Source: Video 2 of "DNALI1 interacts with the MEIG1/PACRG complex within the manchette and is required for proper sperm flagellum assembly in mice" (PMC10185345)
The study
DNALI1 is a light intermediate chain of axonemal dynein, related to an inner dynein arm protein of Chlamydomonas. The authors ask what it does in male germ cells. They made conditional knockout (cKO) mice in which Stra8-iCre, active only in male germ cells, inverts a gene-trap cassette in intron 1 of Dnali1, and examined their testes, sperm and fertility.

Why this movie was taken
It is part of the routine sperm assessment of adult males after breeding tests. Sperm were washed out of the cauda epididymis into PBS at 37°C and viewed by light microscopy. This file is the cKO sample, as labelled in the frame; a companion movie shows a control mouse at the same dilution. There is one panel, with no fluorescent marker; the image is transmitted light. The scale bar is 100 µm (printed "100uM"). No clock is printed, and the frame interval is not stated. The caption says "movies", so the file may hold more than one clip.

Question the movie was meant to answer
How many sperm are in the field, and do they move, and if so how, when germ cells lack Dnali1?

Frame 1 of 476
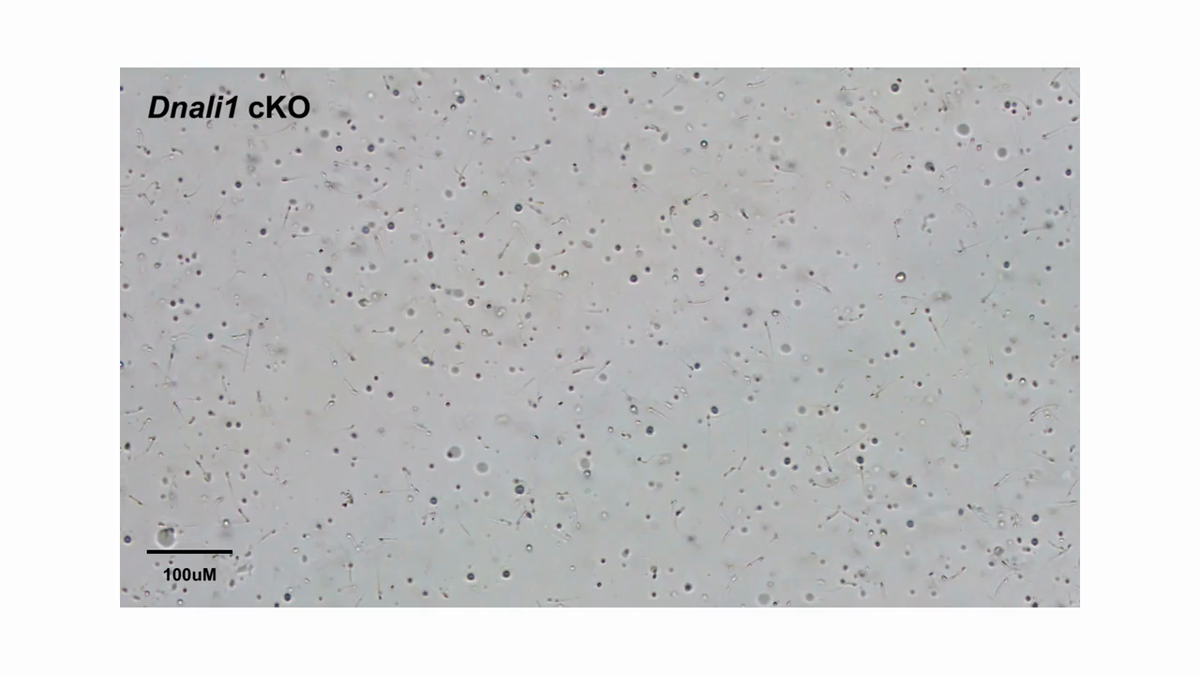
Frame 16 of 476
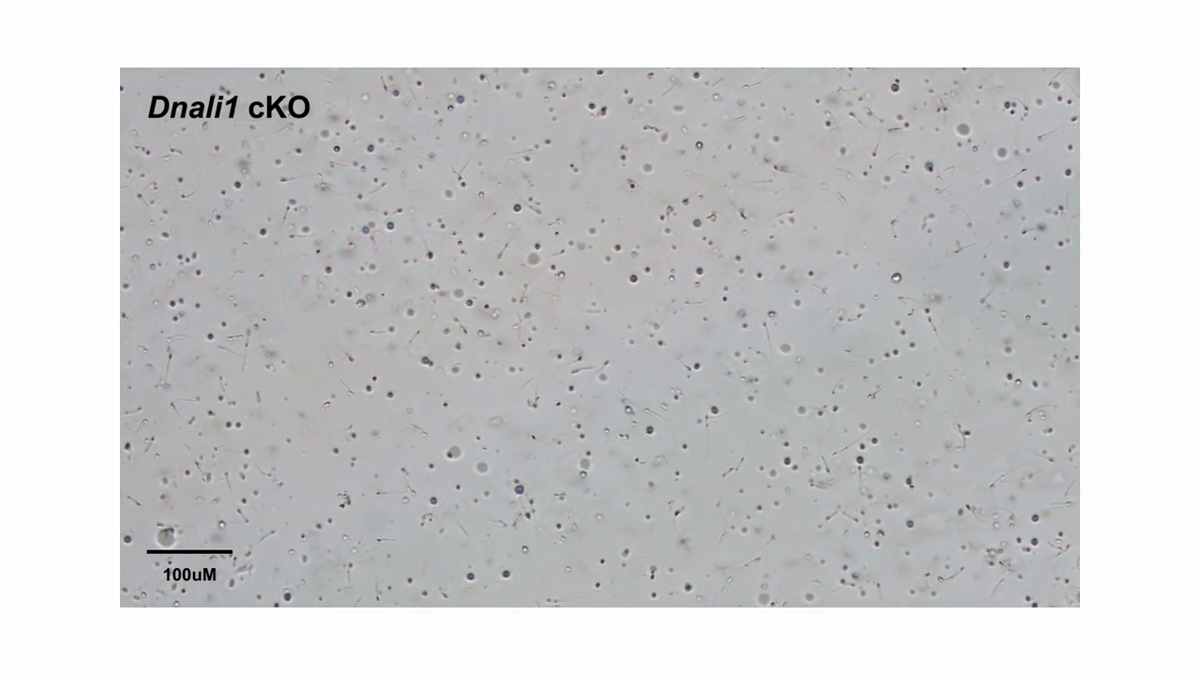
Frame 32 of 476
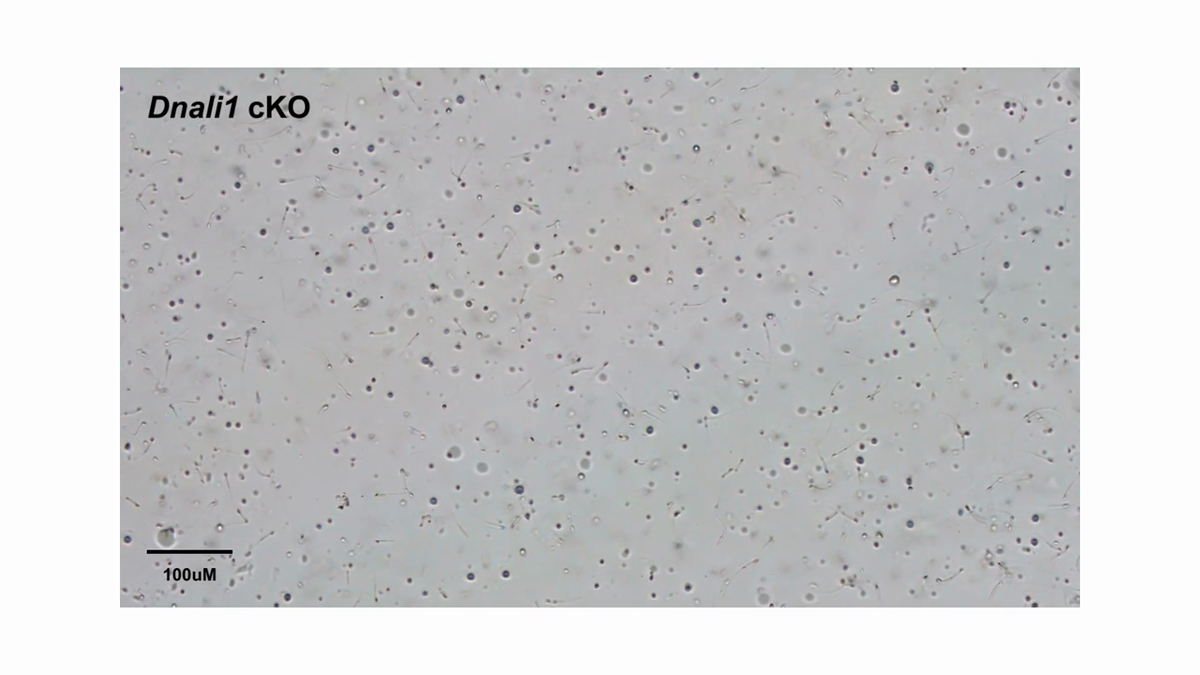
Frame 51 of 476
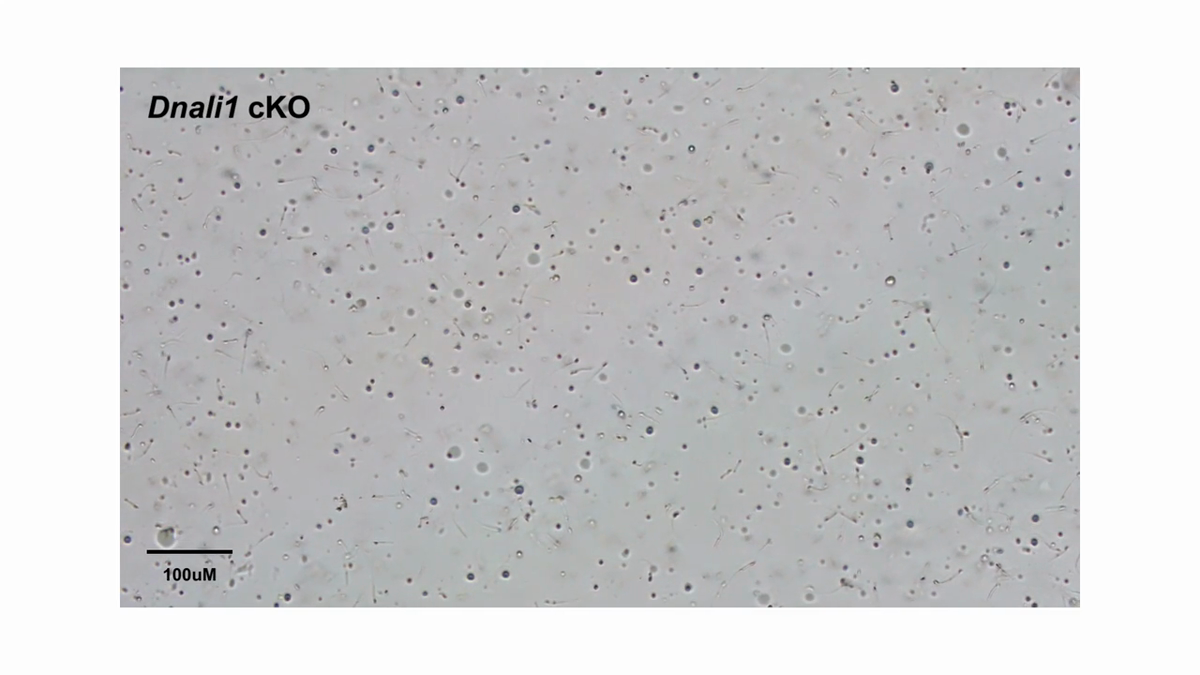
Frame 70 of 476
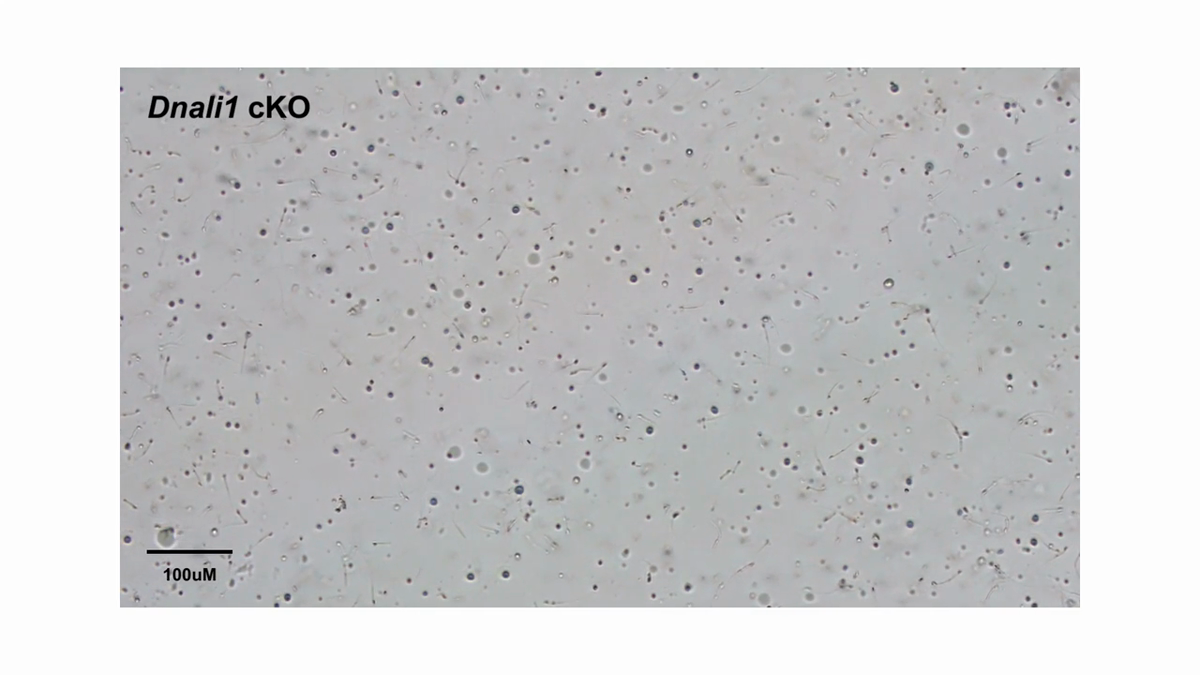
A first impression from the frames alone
Beating is absent in every sperm that can be followed, with no motile or twitching minority. Seen: recognisable sperm slide with one shared drift and keep their tail shapes; no bend travels along any flagellum. Established: Chlamydomonas mutants lacking some inner arms usually still swim, more slowly. Inference: complete failure is stronger than losing a few inner arms would predict, so DNALI1 may be needed for more arms in mouse sperm or for building other flagellar parts. The lack of normal escapers fits efficient Cre deletion. Death or low ATP would look the same.

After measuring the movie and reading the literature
Mouse sperm lacking DNALI1 drift without beating
None of 27 sperm followed by hand in this movie of mice lacking DNALI1 in germ cells shows a visible tail beat, which fits what the authors and other mouse studies already report, although a small motile minority cannot be ruled out.

Mouse sperm swim by sending bends down the tail. What this movie cannot settle comes first: whether the cells are alive, whether they have ATP, which dyneins are missing, and whether a few percent still move.

What is seen is plain. I picked 27 recognisable sperm in two regions and viewed each closely; 0 of 27 beats or twitches. They lie still or float. Of 233 moving objects, round bodies included, none departs from the common heading, but their speeds range widely and most tracked objects are stuck, so 'one shared drift' is right for direction only. The change that sliding cannot explain is at most 0.115 in these sperm, against a median of 0.894 for the control. The two movies overlap slightly: 35 of 1326 control spots lie below the knockout maximum.

The test has limits. Fast artificial bends of one pixel (1.2 micrometres) raised the value clearly in 26 of 27 sperm, but slow ones in only 3 of 27. Faint tails are tested poorly. Zero of 27 allows up to about 10% beating cells, so it does not contradict the 5% motile that the authors plot. 'No motile or twitching minority' therefore holds for the cells followed, not for the sample. Frames after 257 were left out, since the file slows and later freezes.

None of this is new. The caption says almost all sperm are immotile, Figure 5 plots it for six males, and the discussion and model give dynein-arm and tail-building roles. Malformed tails and disordered sheaths and axonemes are shown, and the blot and testis staining support efficient deletion.

The nearest independent result, PMC9932082, found every epididymal sperm of a full knockout immotile though normal in shape, with DNAH1 and DNAH7 missing, DNAH10 kept and a lopsided fibrous sheath. I therefore favour partial inner-arm loss plus misbuilt tails (about 80%); that cause is inferred from published work, not from this movie. Against complete paralysis as a rule, another mouse line has reduced motility with visible inner arms, and one patient kept some swimming sperm.

Death or energy loss remains possible (about 15%). A beating control argues against a generally bad preparation, but not against death following from malformed tails. Viability staining and reactivation with ATP would decide.

The finding is sound when narrowed, and already reported.

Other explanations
1. Death or ATP loss as the main cause (about 15%). Needed test, not possible here: viability stain, ATP assay, or reactivation. For: sperm washed into PBS, many round bodies, deformed cells, no viability data seen. Against: control beats, and an independent knockout with normal-looking sperm is immotile. Death following from malformed tails remains open.
2. Artefact for the clear cells: frozen file, compression or frame rate (about 5%). For: frozen end, codec effect untested. Against: live drift in frames 1-257 and recovery of fast injected bends in 26 of 27.
3. Not exclusive: at least one twitching or motile sperm, or a slow low-amplitude bend, was missed somewhere in the field (about 35%). For: authors plot about 5% motile and write 'almost all'; weak sensitivity to slow and faint bends. Against: no candidate seen among the top sites viewed.

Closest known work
Nearest: PMC9932082 (opened). Dnali1-/- mice and a patient: all epididymal sperm immotile, DNAH1/DNAH7 lost, DNAH10 kept, fibrous sheath lopsided. Same: immotility, and both proposed causes. Differs: constitutive deletion, normal gross morphology. Left as new: nothing of substance.
PMC10666298 (opened): Dnali1 nonsense mice, decreased motility, infertile, 9+2 with visible inner arms.
PMC9885801 (opened): human DNALI1 mutation, inner-arm loss, 7.5-16.4% motile.
PMC10185345, the source (opened).
PMC11949491 (DNAH12) and PMC11540302 (DNAH3): search results only.
Chlamydomonas: a check gave no direct paper on p28 mutants; 'usually still swim' is background knowledge, untested here.

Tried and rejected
A bright patch near x 473, y 330 in the motion map looked like a twitching cell; frame by frame it is objects sliding past a non-beating sperm. Tiles near (1014,382) and (874,542) are drift past stuck objects, with peaks partly on global jump frames 17-26. 'Fraction explained' by local motion was about 0.3 in both movies and did not discriminate. Global phase correlation gave small shifts and was not used for drift. The strict detector found only 10 sites, some of them not clear sperm, with 4 sites injected; replaced by 27 hand-picked sperm. The earlier wording 'no beat above about 1 px' is withdrawn: it holds for fast bends only.

